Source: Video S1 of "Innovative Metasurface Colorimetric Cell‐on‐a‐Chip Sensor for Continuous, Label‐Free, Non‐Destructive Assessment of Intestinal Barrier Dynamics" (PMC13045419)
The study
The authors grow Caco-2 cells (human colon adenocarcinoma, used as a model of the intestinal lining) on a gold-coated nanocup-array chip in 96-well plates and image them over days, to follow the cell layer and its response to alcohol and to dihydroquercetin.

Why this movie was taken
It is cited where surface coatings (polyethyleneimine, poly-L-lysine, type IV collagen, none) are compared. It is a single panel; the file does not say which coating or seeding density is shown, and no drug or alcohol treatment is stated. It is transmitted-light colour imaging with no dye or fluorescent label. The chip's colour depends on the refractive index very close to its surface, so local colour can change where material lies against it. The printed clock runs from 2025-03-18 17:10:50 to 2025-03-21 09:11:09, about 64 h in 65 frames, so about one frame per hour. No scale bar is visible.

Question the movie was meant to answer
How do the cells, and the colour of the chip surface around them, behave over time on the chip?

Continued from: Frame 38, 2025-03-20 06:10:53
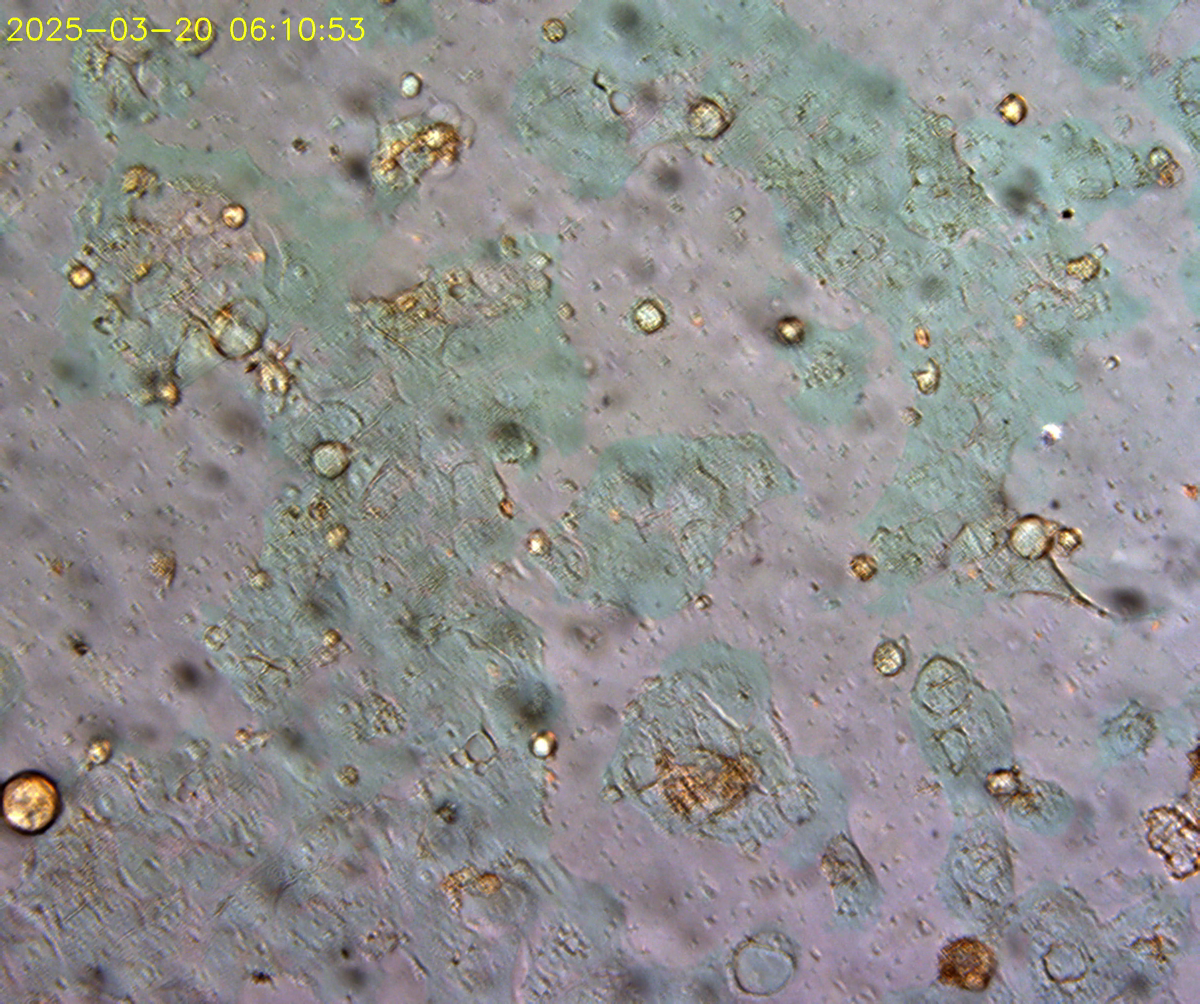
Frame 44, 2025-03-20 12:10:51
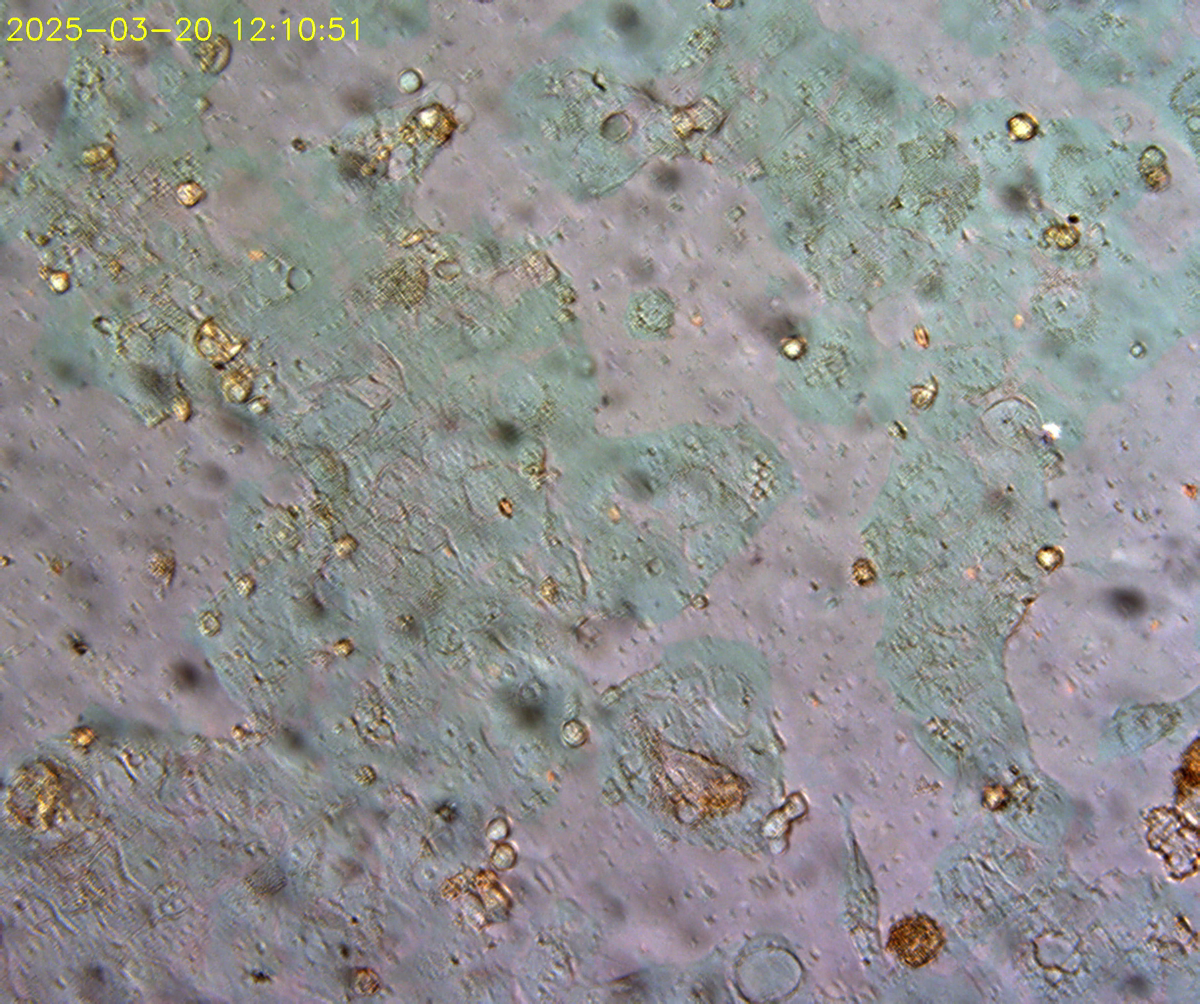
The network is closing by zipping islands together, and it now gives its best evidence of division. At lower right, the oval group absorbs a round neighbour by 07:10, then meets the right-hand sheet. By 09:10 their footprints are continuous along a smooth, concave edge, as expected of a shared actomyosin cable. The main island joins the central group by about 09:10, and its bunched upper edge spreads again over much of the bare chip.

The long-rounded cell in the right-hand sheet gives way to two touching, unequal bodies at 09:10, beside its older small neighbour, and these are largely flattened an hour later. Respreading of both parts makes delayed mitosis likelier than extrusion, though the inequality is unusual and chromosomes are unseen. The main island's rounded cell also flattens, by 12:10, without resolved daughters.

At the tip of the central group, a flat, well-spread cell fills with a cluster of small clear compartments from about 09:10. Its broad footprint persists, so it is not simply detaching; vacuoles or small internal lumens would fit.

Late attachment persists: a lone round cell gains a footprint without touching neighbours, so contact helps but is not required. The large far-left sphere settles into a granular mass. At lower centre, the island's right margin contracts into a twisted refractile body, leaving a slender cell stranded; tension probably broke that link.

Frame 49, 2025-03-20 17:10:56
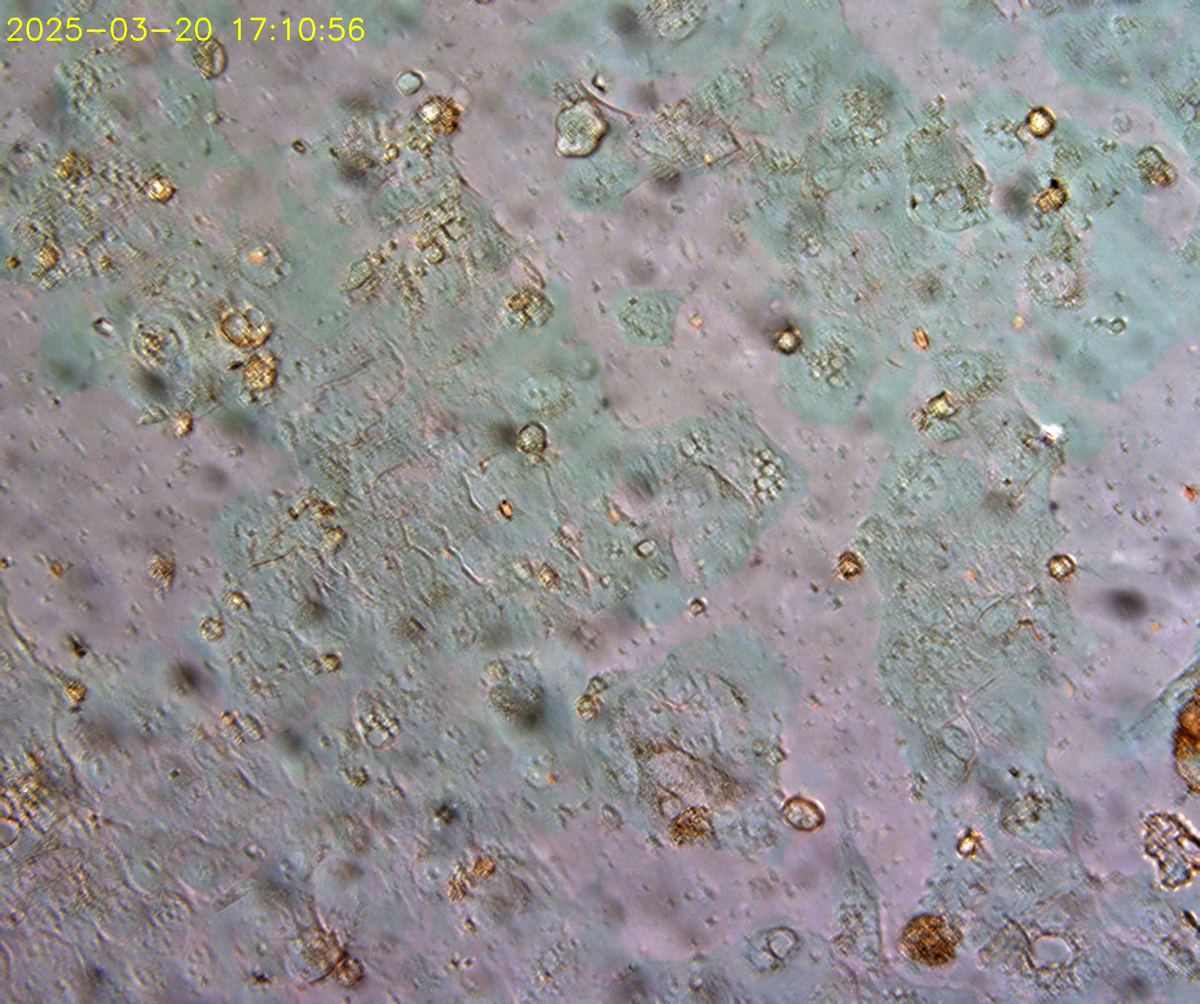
The network now closes gaps mainly by crawling. Along the right-hand sheet's outer side, the taut, concave edge loses its dark border by 13:10 and bulges over bare chip by 15:10, with the footprint advancing too. If an actomyosin cable shaped that edge, it was short-lived and gave way to lamellipodial spreading. Similarly, the main island's upper edge extends until its footprint meets the isolated top group, although that group's refractile body stays rounded.

Elsewhere contraction wins. The top band's left end retreats, and a cell there rounds into a large sphere by 16:10, already lobed an hour later; loss of adhesion with blebbing fits that better than stable mitotic rounding. The twisted body beside the lower-centre island switches between bilobed, oval and rod shapes every hour without respreading, so its cortex is probably still contractile but substrate grip is weak. The far-left granular mass spreads out unevenly but stays granular, with taut lines in the sheet beside it, so neither collapse nor recovery is settled.

The clear compartments in the central group's tip cell have grown, while its footprint stays broad. No completed division is clear.

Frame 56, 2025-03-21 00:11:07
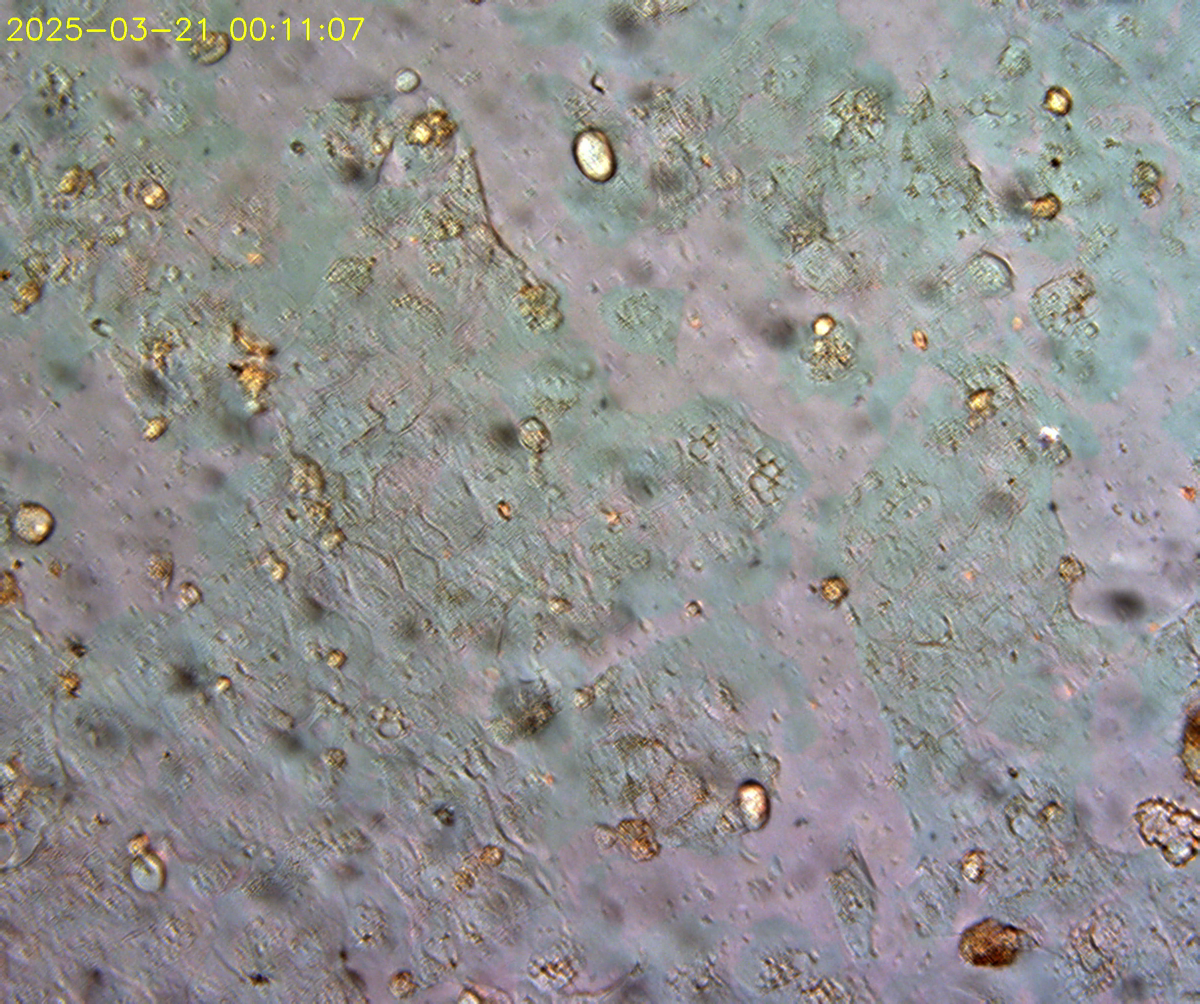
The network keeps closing by edge advance while tension reshapes its free margins. The right-hand sheet's footprint spreads outward from 18:10 and, by about 21:11, runs beneath a bare pocket toward the cell at the field's far right margin. The remaining concave border could be a tensioned actomyosin edge. Its opposite side also creeps toward the central group, though bare chip remains between them. In contrast, the main island's upper flank straightens into a thickened edge by 19:10 and stays taut, favouring sustained contraction. Within the upper-right group, a narrow bare slit lies along a second taut edge from 18:10, so tension can also open gaps inside the sheet.

Rounding follows several courses. Near the lower-right granule, a cell rounds by 21:11, looks folded or bilobed an hour later and is flat by 00:11; division fits, but daughters are unresolved. The top band's bright cell never spreads and never settles as a sphere: it is small with blebs at 18:10, a bilobed rod at 20:11 and an oval again by 22:11. Such cycles point to a contractile, poorly attached cell more than to mitosis. The formerly twisted body likewise keeps changing shape and ends against the lower-centre island, still unspread.

The clear compartments in the central group's tip cell enlarge again, and similar ones appear in the cell beside it.

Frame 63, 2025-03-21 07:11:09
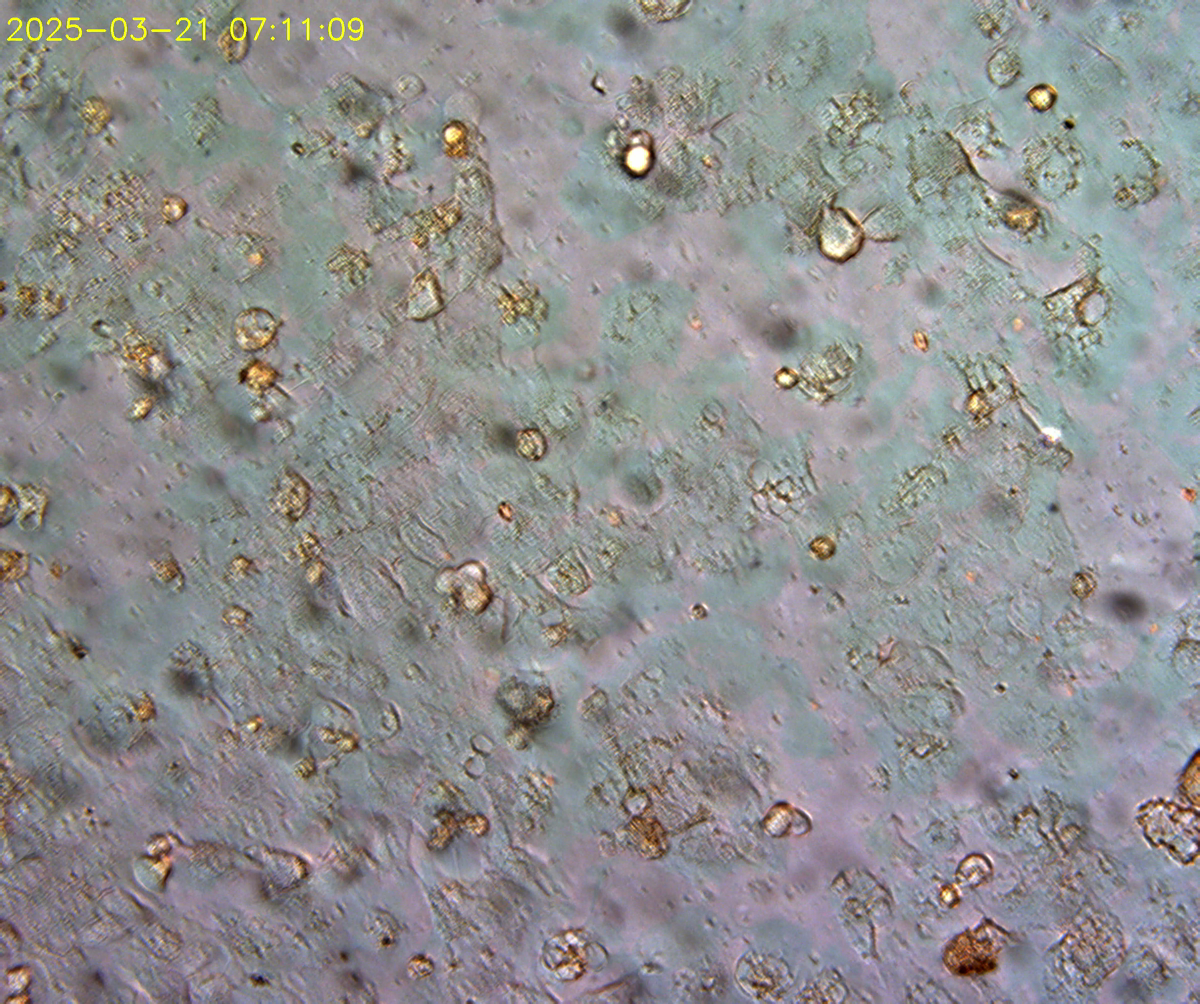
The network is now zipping its largest bare channel shut. The central group and right-hand sheet creep toward each other until, by about 06:11, their footprints meet along the upper part; the lower end stays open. Along the main island's upper flank, the taut edge holds until at least 03:11, then loses its straight line by 05:11 and bulges outward, so tension there was long-lived but not permanent. Probably lamellipodial advance regained the upper hand. The upper-right slit widens by 02:11 and stays open, and the field-wide colour-shifted area has levelled off near 60%, so local closing no longer adds much cover.

The top band's unspread cell goes from a smooth sphere to a rod by 06:11, then to a small bright body with granular lobes an hour later. Death is possible, but it looked much like this at 18:10 and rounded up again, so another contraction cycle fits too.

Below that band, a flat cell rounds gradually over about five hours and ends as a teardrop held by fine strands, probably retraction fibres; mitotic entry or detachment could explain it. In the main island, two neighbours round up together by 04:11, joined by a strand. One flattens again by 06:11; the other becomes unequally lobed, so blebbing fits better than clean division. Clear compartments now also fill a cell across the channel, in the right-hand sheet.

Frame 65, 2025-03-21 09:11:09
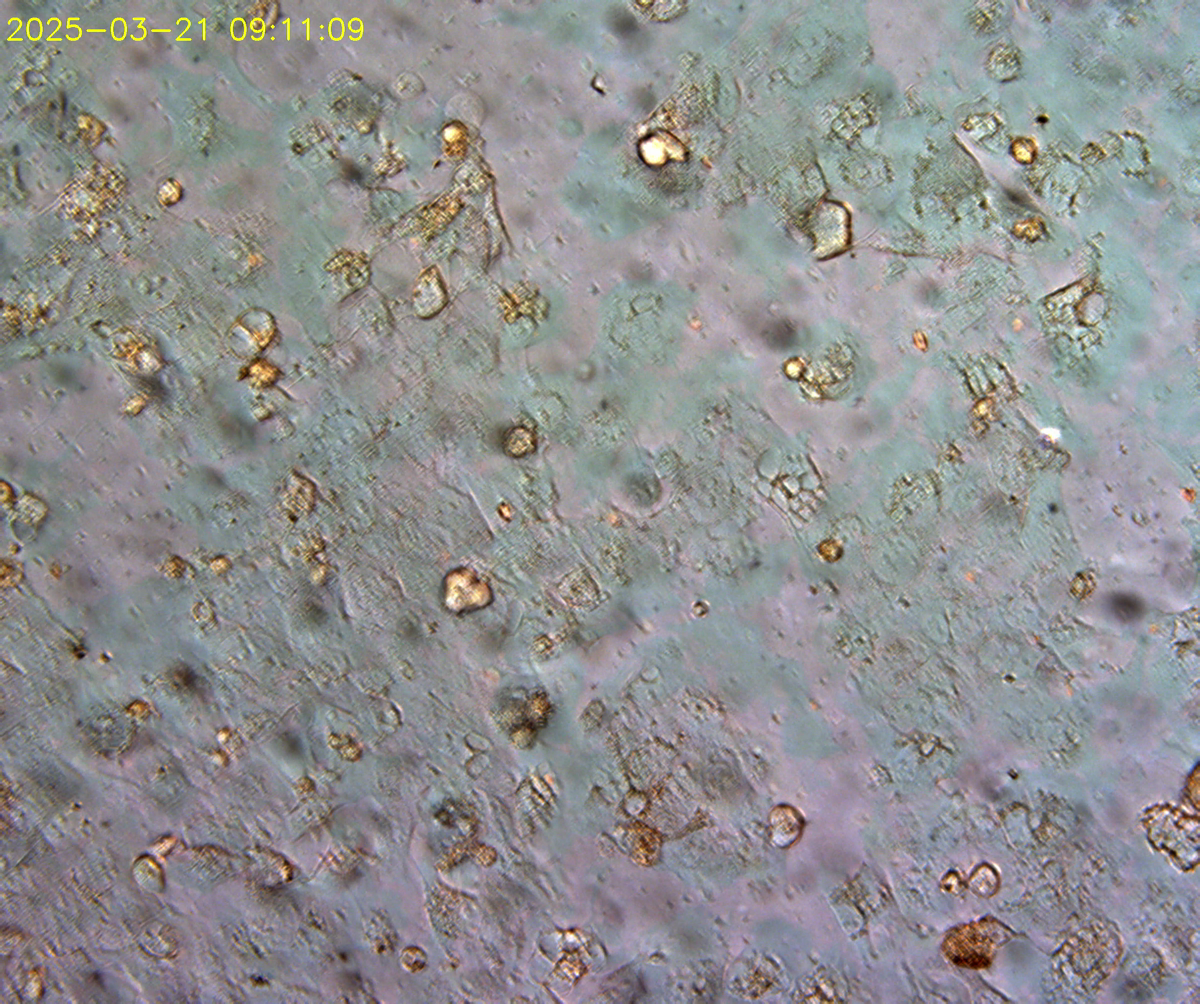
The layer ends contractile and uneven, with gaps persisting beside areas that have closed. The top band's unspread cell becomes two smooth, nearly equal touching spheres by 08:11, and an hour later one stays bright while the other is irregular. Delayed cytokinesis would give this, since together the spheres hold close to the earlier sphere's volume. But the cell has repeatedly changed shape without spreading, so another round of blebbing is at least as likely, and chromosomes are unseen.

The teardrop below that band compacts, then turns angular and less refractile while keeping a long strand toward its neighbours, so it is probably regaining grip without dividing. The main island's lobed cell becomes bilobed, then trilobed: blebbing or multipolar division could explain this.

In the upper-right group, the spindle-shaped bare slit stays open along its taut edge, probably because contractility keeps neighbours apart. The tip cell of the central group is now packed with large clear compartments, and a right-hand cell holds one nearly filling its body. These could be stress vacuoles or intracellular lumens. After 64 h, bare channels remain, so no closed epithelial barrier has formed in this field.

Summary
Caco-2 cells build a sheet by gripping the chip, flattening and holding onto neighbours. Integrins, actin and E-cadherin probably drive these steps, but none is labelled here. At 17:10 on 18 March most cells were round and single, with few broad footprints. By 23:10 neighbours had flattened together into small islands. By 12:10 on 19 March recruitment had enlarged these, while some marginal cells recoiled or rounded. From about 14:10 that day, and through 20 March, lamellae met and islands fused into a network. Growth came mainly from spreading and recruitment. Rounding sometimes ended in paired bodies, best at 09:10 on 20 March, where both parts respread; chromosomes were unseen and cell number was not measured. Attachment stayed reversible: cells blebbed, rounded and re-spread, and edges alternated between taut and crawling, probably as actomyosin tension competed with protrusion. On the last day and a half, clear compartments grew inside several flat cells. By 09:11 on 21 March cells covered most of the field, but bare channels and a slit open since the previous evening remained. Barrier function was not measured.

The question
The movie answers this partly. It shows clearly that cells attach unevenly, spread, join and fuse over 64 h, and that the local colour shift follows close contact. The shifted area rises from roughly a tenth of the field at first to about 30% by 12:10 on 19 March and 55% by 12:10 on 20 March. It reaches about 60% by 22:11, then levels off. Part of that plateau may be contrast lost under refractile or vacuolated cells, because smooth bare chip still shrinks until about 06:11. Shifted areas match the expanding islands, and footprints shrink within an hour when cells contract. The lower-left sheet is shifted too, but more patchily, and against uneven illumination it is easy to miss. Without spectra, a cell-free reference or a known coating, the movie cannot calibrate colour against adhesion, compare coatings or show barrier tightness.

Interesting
First, faint footprints persisted where the upper-right group had contracted by 12:10 on 19 March, and the group later re-spread. Cells may leave membrane or matrix that eases return. Confidence is low to moderate; membrane dye with laminin and fibronectin staining, then tracking re-spreading over old footprints, would test it.

Second, a top-band cell rounded by 16:10 on 20 March and never re-spread as a whole. It cycled through blebbed, bilobed, spherical and rod shapes before becoming two touching spheres by 08:11. Persistent contractile blebbing explains the cycling best; delayed mitosis or death remains possible. Confidence is low; H2B-fluorescent protein with a caspase reporter, imaged every few minutes, would separate these.

Third, clear compartments enlarged within flat, attached cells. In the central group's tip cell they grew from small clusters around 09:10 on 20 March to pack the cell by the end, and neighbouring and right-hand cells followed. They could be intracellular lumens from misplaced apical membrane, like the VAC-like structures reported in calcium-depleted Caco-2 (PMC13547361), or stress vacuoles. Confidence is high that compartments formed, low about their identity. Confocal staining for villin, F-actin and ZO-1, plus LAMP1 and a fluid-phase tracer, would distinguish them.

